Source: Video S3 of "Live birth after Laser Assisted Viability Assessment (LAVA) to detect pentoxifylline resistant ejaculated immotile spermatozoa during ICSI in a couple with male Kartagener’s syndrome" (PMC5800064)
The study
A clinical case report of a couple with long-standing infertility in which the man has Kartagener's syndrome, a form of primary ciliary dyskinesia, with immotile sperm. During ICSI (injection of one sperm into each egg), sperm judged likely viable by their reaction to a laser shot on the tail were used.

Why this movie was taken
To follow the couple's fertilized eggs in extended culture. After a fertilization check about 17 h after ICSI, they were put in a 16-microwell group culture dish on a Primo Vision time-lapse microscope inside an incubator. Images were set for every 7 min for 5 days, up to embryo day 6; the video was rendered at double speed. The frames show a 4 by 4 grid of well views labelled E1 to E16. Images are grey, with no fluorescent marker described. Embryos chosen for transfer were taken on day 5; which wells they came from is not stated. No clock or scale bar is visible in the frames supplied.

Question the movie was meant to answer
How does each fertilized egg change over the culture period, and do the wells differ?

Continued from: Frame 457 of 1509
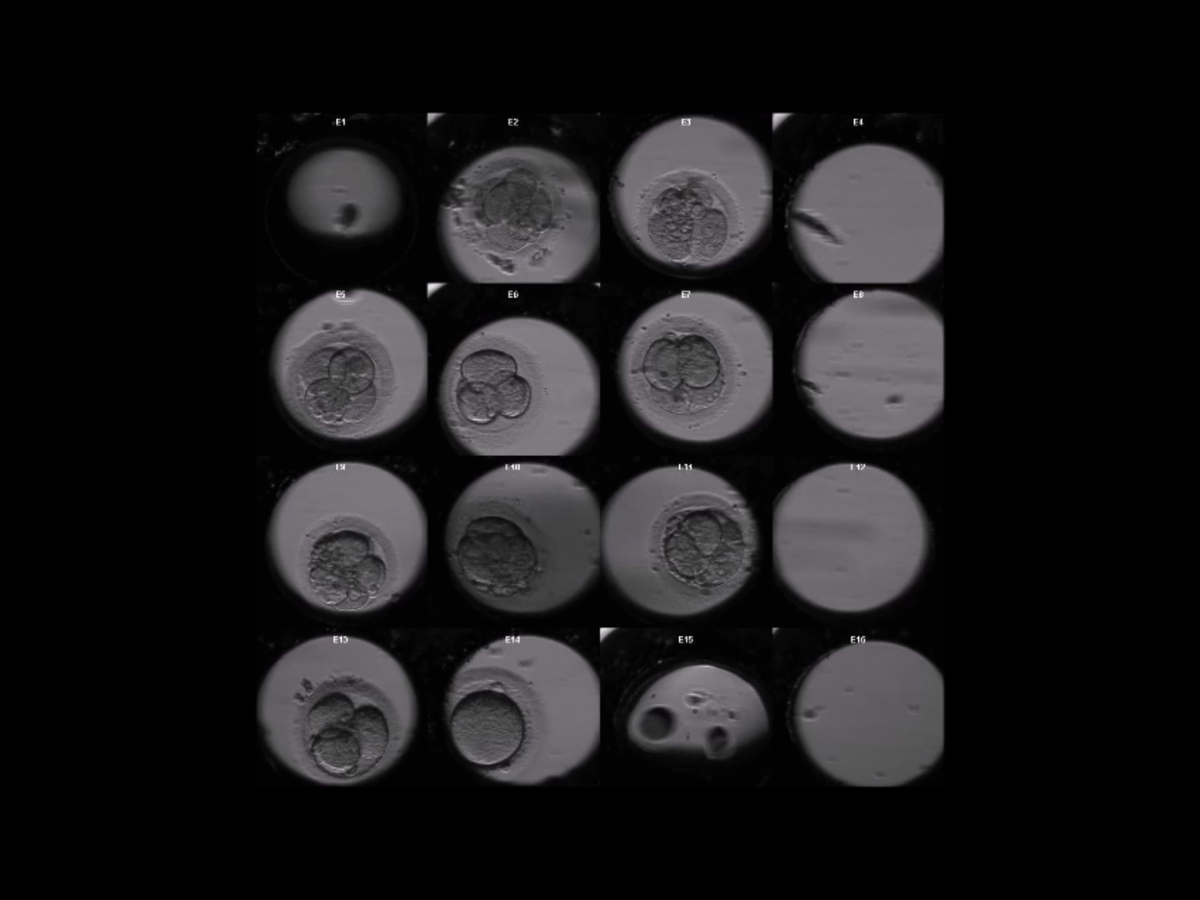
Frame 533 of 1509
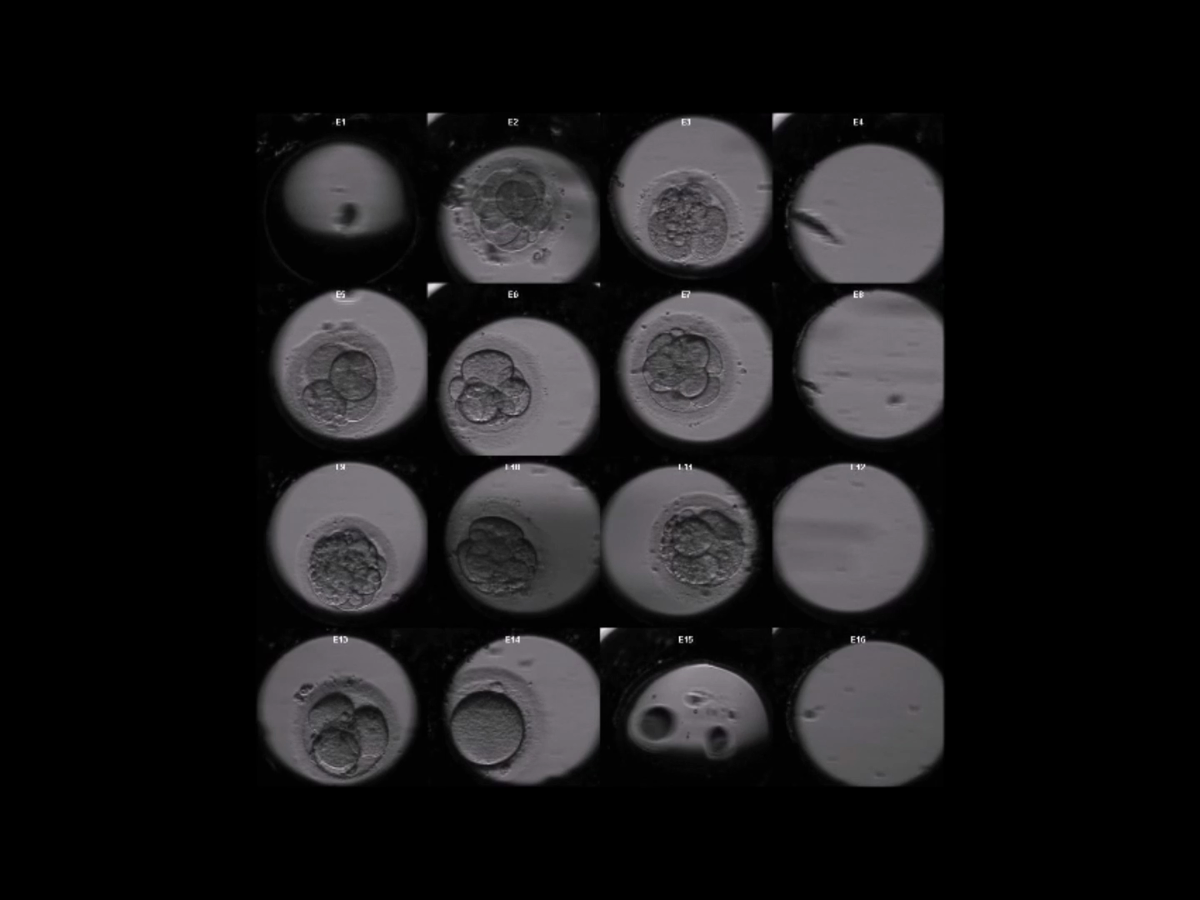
E9 and E7 follow E2 into the third cleavage round. E9's smooth side divides first: its upper cell becomes two near frame 463, and its other large cells give way to several rounded ones within about three hours. Many fragments persist, so blebbing continues beside real cleavage. In E7 one of the two large upper cells is replaced by smaller cells, and the other follows after a lag, leaving a close cluster of probably six or more. The staggered order suggests independent cell cycles. The tight fit is probably crowding; nothing yet shows compaction.

E6 keeps three large cells but small round bodies appear in its clefts and margins. They look more like shed cytoplasm, or a small cell coming back into view, than a full cleavage round. E11 briefly loses its borders, then regains rounded cells among more fragments, so another division is possible but unproven.

E10 recovers smooth, rounded borders, so its crumpling was partly transient and did not mean complete fragmentation. E2 continues its round, showing six or more cells around one rounded profile. E5's cells shift and overlap without a clear division; E13 holds, and E14 stays undivided.

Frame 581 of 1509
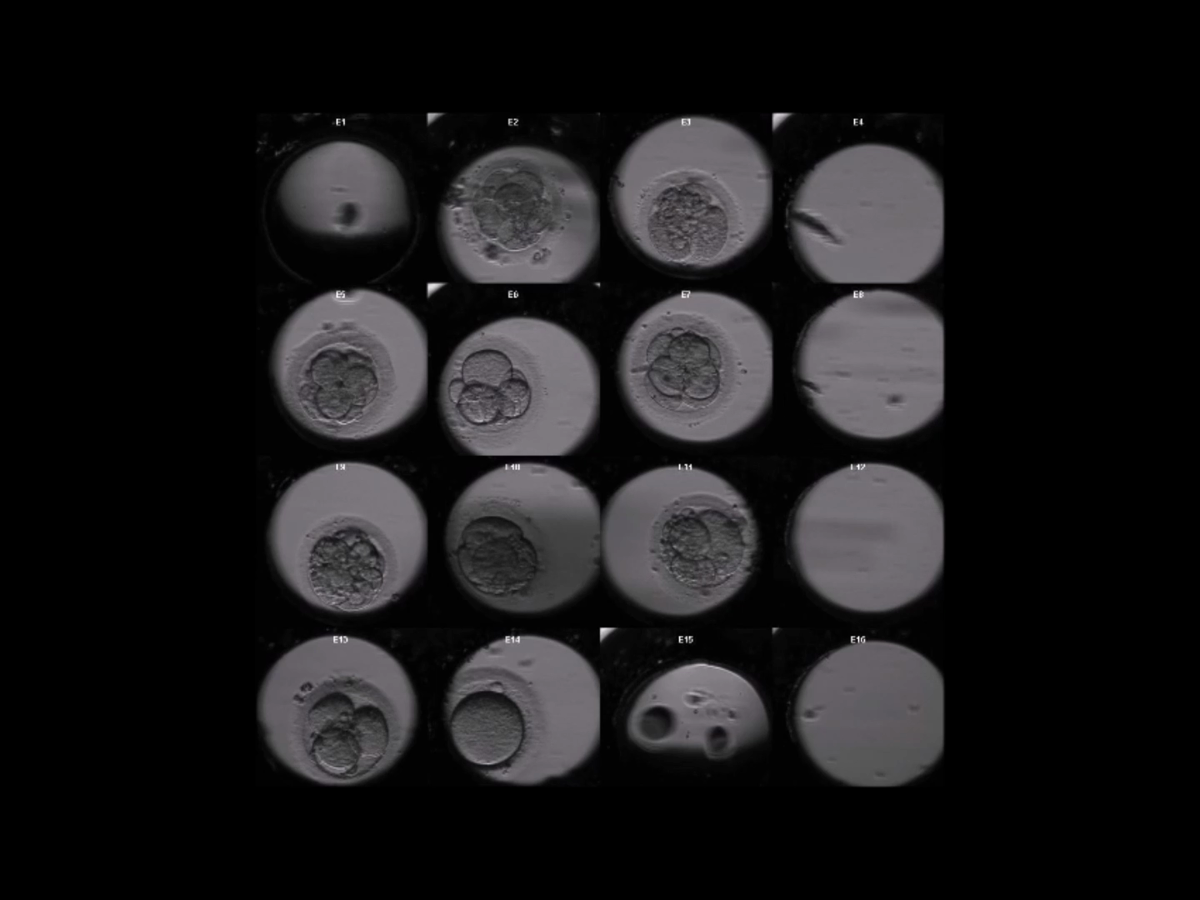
E5 joins E2, E9 and E7 in the third cleavage round, splitting its cytoplasm among smaller blastomeres. Its large, overlapping cells first distort and draw together, then resolve over a short span into a ring of at least five or six similar rounded cells, with others probably hidden. Such a quick change suggests its blastomeres entered mitosis close together, more synchronously than E7's staggered round, and its fragmented first cleavage has not stopped it.

E7 settles into a rosette of about six rounded cells. Small dark spots in some may be nuclei re-forming after mitosis. The clear outlines show that the cells have not compacted.

E2's prominent round cell becomes less distinct among its neighbours, through overlap or further division. E11's right side clears into one broad, smooth cell as overlying fragments shift, so it is probably a sister blastomere that has not yet divided. E9's many rounded profiles and E3's fragments rearrange. E6, E10 and E13 mostly hold, so they now lag the others; E14 remains undivided.

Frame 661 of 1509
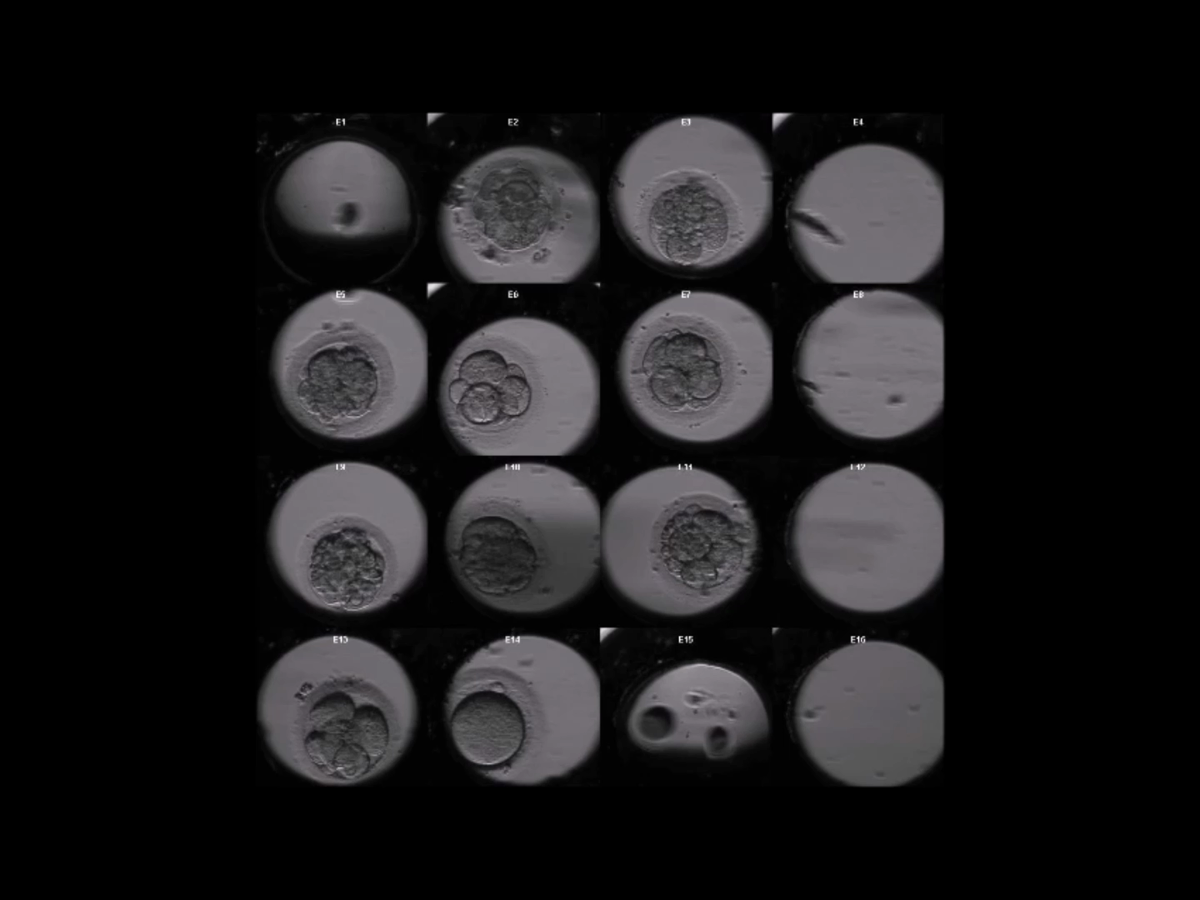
The slower embryos now resume cleaving or try to, while E7 rests after its third round. E6's large upper blastomere loses its round shape abruptly near frame 601, becomes lobed as if dividing, then rounds up as a narrower cell with another profile tucked behind. That cell widens again before the interval ends, and no lasting pair of daughters is seen. It probably entered mitosis and failed to complete cytokinesis, though overlap could hide a daughter.

E13's lower cells distort and give way to smaller ones, making at least five. E11's broad right-hand cell rounds up, distorts and separates into several rounded cells around a central one, which is the late division of that blastomere.

E5's neat ring becomes a more crowded cluster of smaller, less distinct profiles, probably through further division. E3's large lower cell is replaced by smaller profiles, from division or more fragmentation. E10's borders soften again, but its earlier reversal argues against calling this compaction. E9 stays a mass of rounded profiles, E2 mainly rearranges, and E14 remains undivided.

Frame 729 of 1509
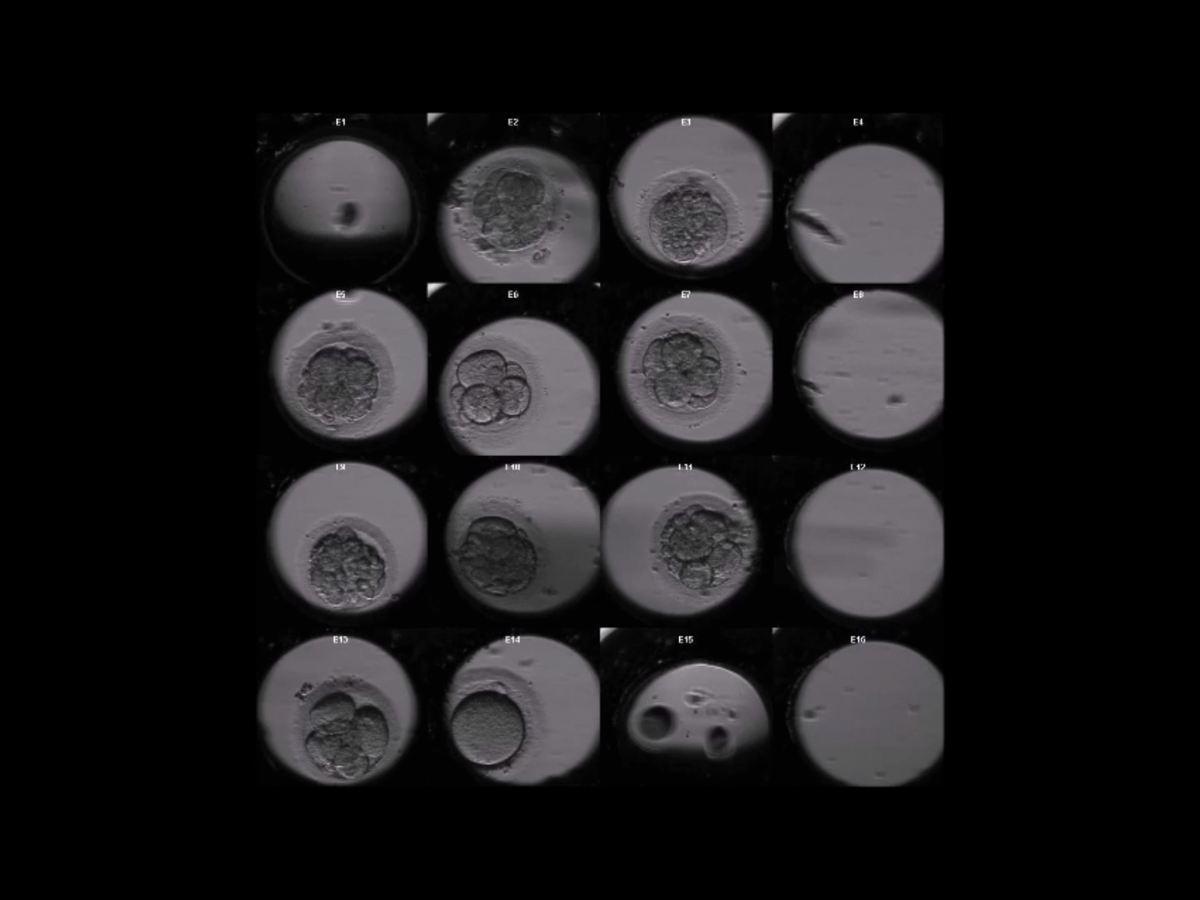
Most embryos are between cleavages, with no clear synchronous round. E7 is the main exception: it holds its rosette for most of the interval, then its large lower cell gives way late to smaller profiles, and small rounded cells now lie along one side. It probably has about eight cells, so its staggered third round is still finishing. The scalloped outline shows that the cells have not yet sealed together by cadherin adhesion, so there is no compaction.

E11's blurred lower region sharpens late into separate rounded cells, either newly divided or relaxed after rearranging. E5 shows more distinct small cells at its edge, supporting my view that it kept dividing. E13's lower cells become smaller and more crowded, probably through further division.

E6's upper cell spreads back to about its former size while a small neighbour slips from view. That strengthens the reading that its recent mitosis failed to produce two lasting cells. E3's lower cell breaks into small lobes, and E9's lobes merge into coarser masses, without clear blastomeres in either. E2 rearranges, E10 holds, and E14 stays undivided.

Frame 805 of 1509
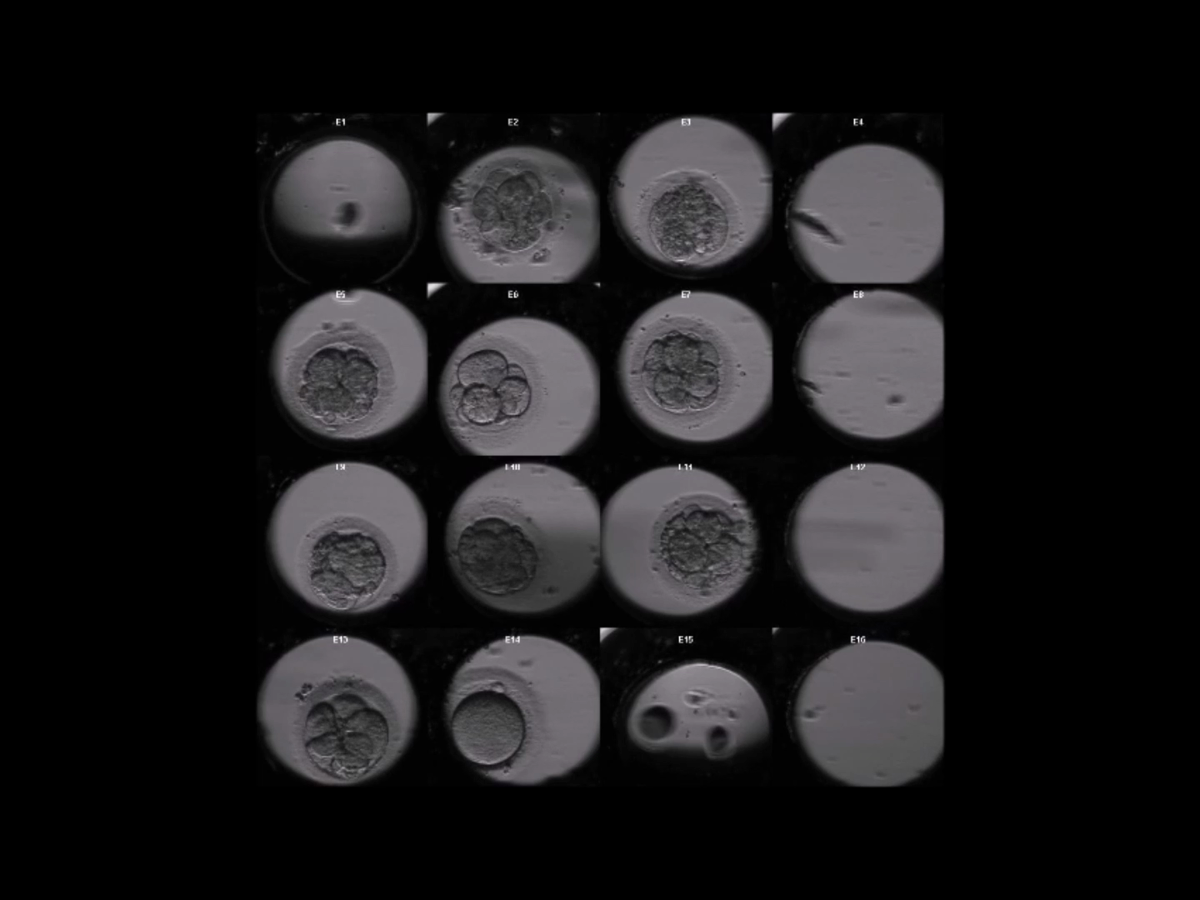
E9 and E13 change most, in different ways. E9 draws in a projecting cell and, from about frame 748, its scalloped lobes flatten into broad, smooth masses with faded borders and a few small bodies left outside. This is probably early compaction, in which cadherin adhesion and cortical tension widen cell contacts, but it must persist to be sure. At roughly 77 h after injection, if pacing is even, E9 would be ahead of every other well.

E13 is still cleaving. Its smooth upper cell splits into two side-by-side cells within about three frames near frame 795, and the right-hand cell gains a second profile. Its cells now meet around a common centre but keep clear clefts.

E5's many scalloped profiles become fewer and broader with radial borders, through closer packing or cells relaxing after division. E11's projecting lower cell is drawn in or divides, leaving a rounder cluster of smaller, crowded profiles. E7 sharpens its lower borders and keeps about eight distinct cells. E2 again resolves into several rounded cells, and E10 shows more internal borders.

E6's upper cell rounds up without dividing. E3 stays finely fragmented with bright vesicle-like bodies, perhaps degenerating. E14 remains undivided.

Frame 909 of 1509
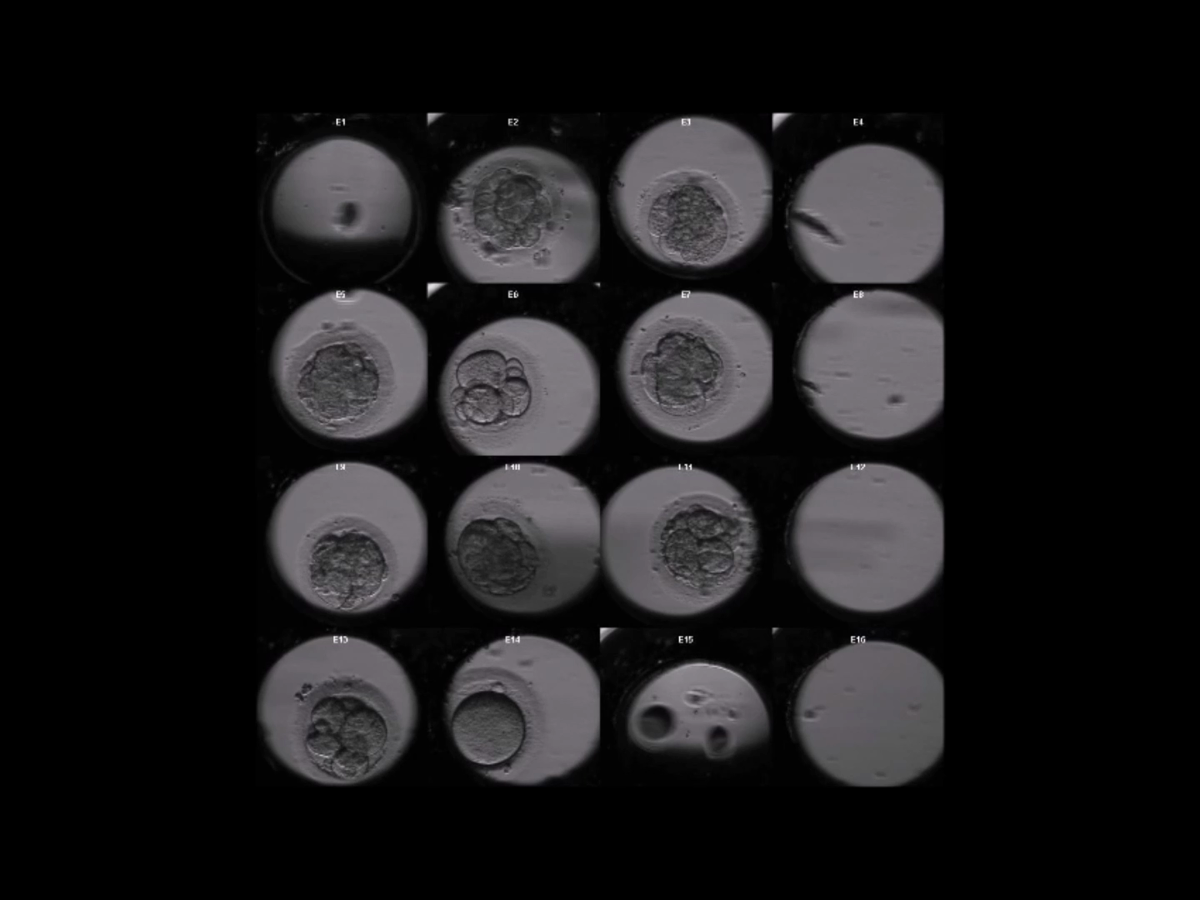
E7 and E5 may be starting compaction, in which blastomeres flatten together through E-cadherin contacts and cortical tension before building an epithelium. E7 keeps distinct rounded cells for the first half of the interval. Its borders then fade into a broad central mass with a few cells still bulging at the edge. E5 first breaks into smaller, more numerous profiles, probably by division, and then its internal borders fade into a rounder, finely scalloped mass. That sequence makes its earlier close packing look more like a pause between divisions than early compaction. Mitosis or overlap could also blur these borders, so they must persist to confirm it.

E9 keeps its blurred borders and rounded outline for the whole interval, with only small bodies outside. Such persistence strengthens the case that it has compacted, excluding some fragments, even though its texture turns coarser.

E6 does not join in: small round bodies appear beside its large upper cell, more like shed cytoplasm or a very unequal division than a cleavage round. E13 gains a small rounded cell but keeps clear clefts, and E11 and E2 rearrange around rounded cells. E10 shows a broader upper cell, E3 remains fragmented, and E14 is still undivided.

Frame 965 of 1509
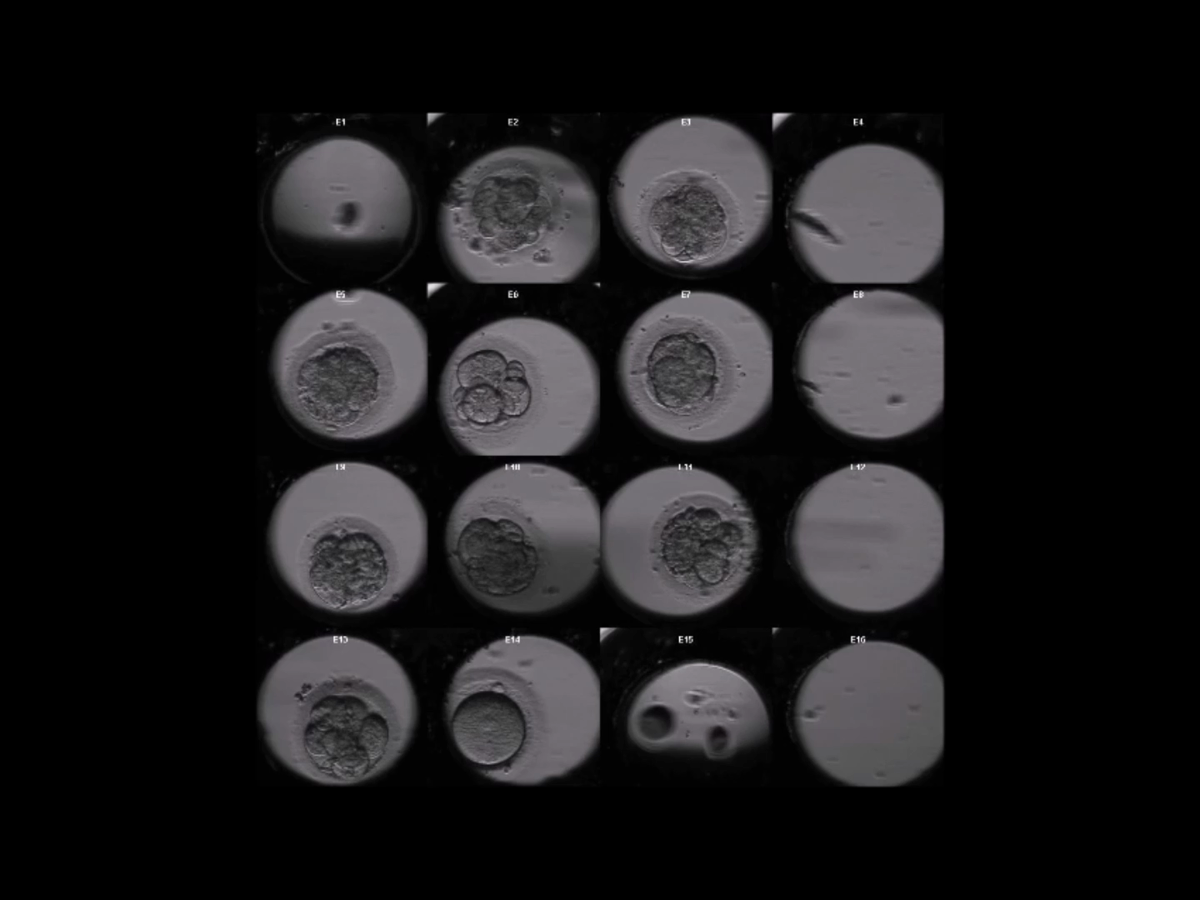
E7 is now compacting convincingly. Its bulging peripheral cells are drawn in step by step during the first half of the interval, leaving a smooth, narrower oval that then persists. A brief mitotic blur would have reversed, so this strengthens the earlier reading. E-cadherin contacts and actomyosin tension probably pull the blastomeres together, preparing outer cells to polarise and seal as trophectoderm. In other human embryos that became blastocysts, compaction averaged about 90 h after ICSI (PMC6955590), close to E7's estimated time. A curved border within E7 and a clear crescent beneath it could be overlapping cells, an excluded cell or widened space under the zona; neither yet shows a blastocoel.

E9 stays rounded and its outline becomes smoother, as expected of a compacted morula. E5 also keeps its faded internal borders and becomes rounder, supporting compaction, though its edge stays finely scalloped. E2's upper cells gather into a broad mass with smaller cells outside, perhaps partial compaction. E13's large right-hand cell distorts and is replaced by smaller profiles near frame 955, probably by division, and E11 stays open and lobed. E10 changes little, E3 only rearranges its lobes, and E6 and E14 hold, consistent with stalled development.

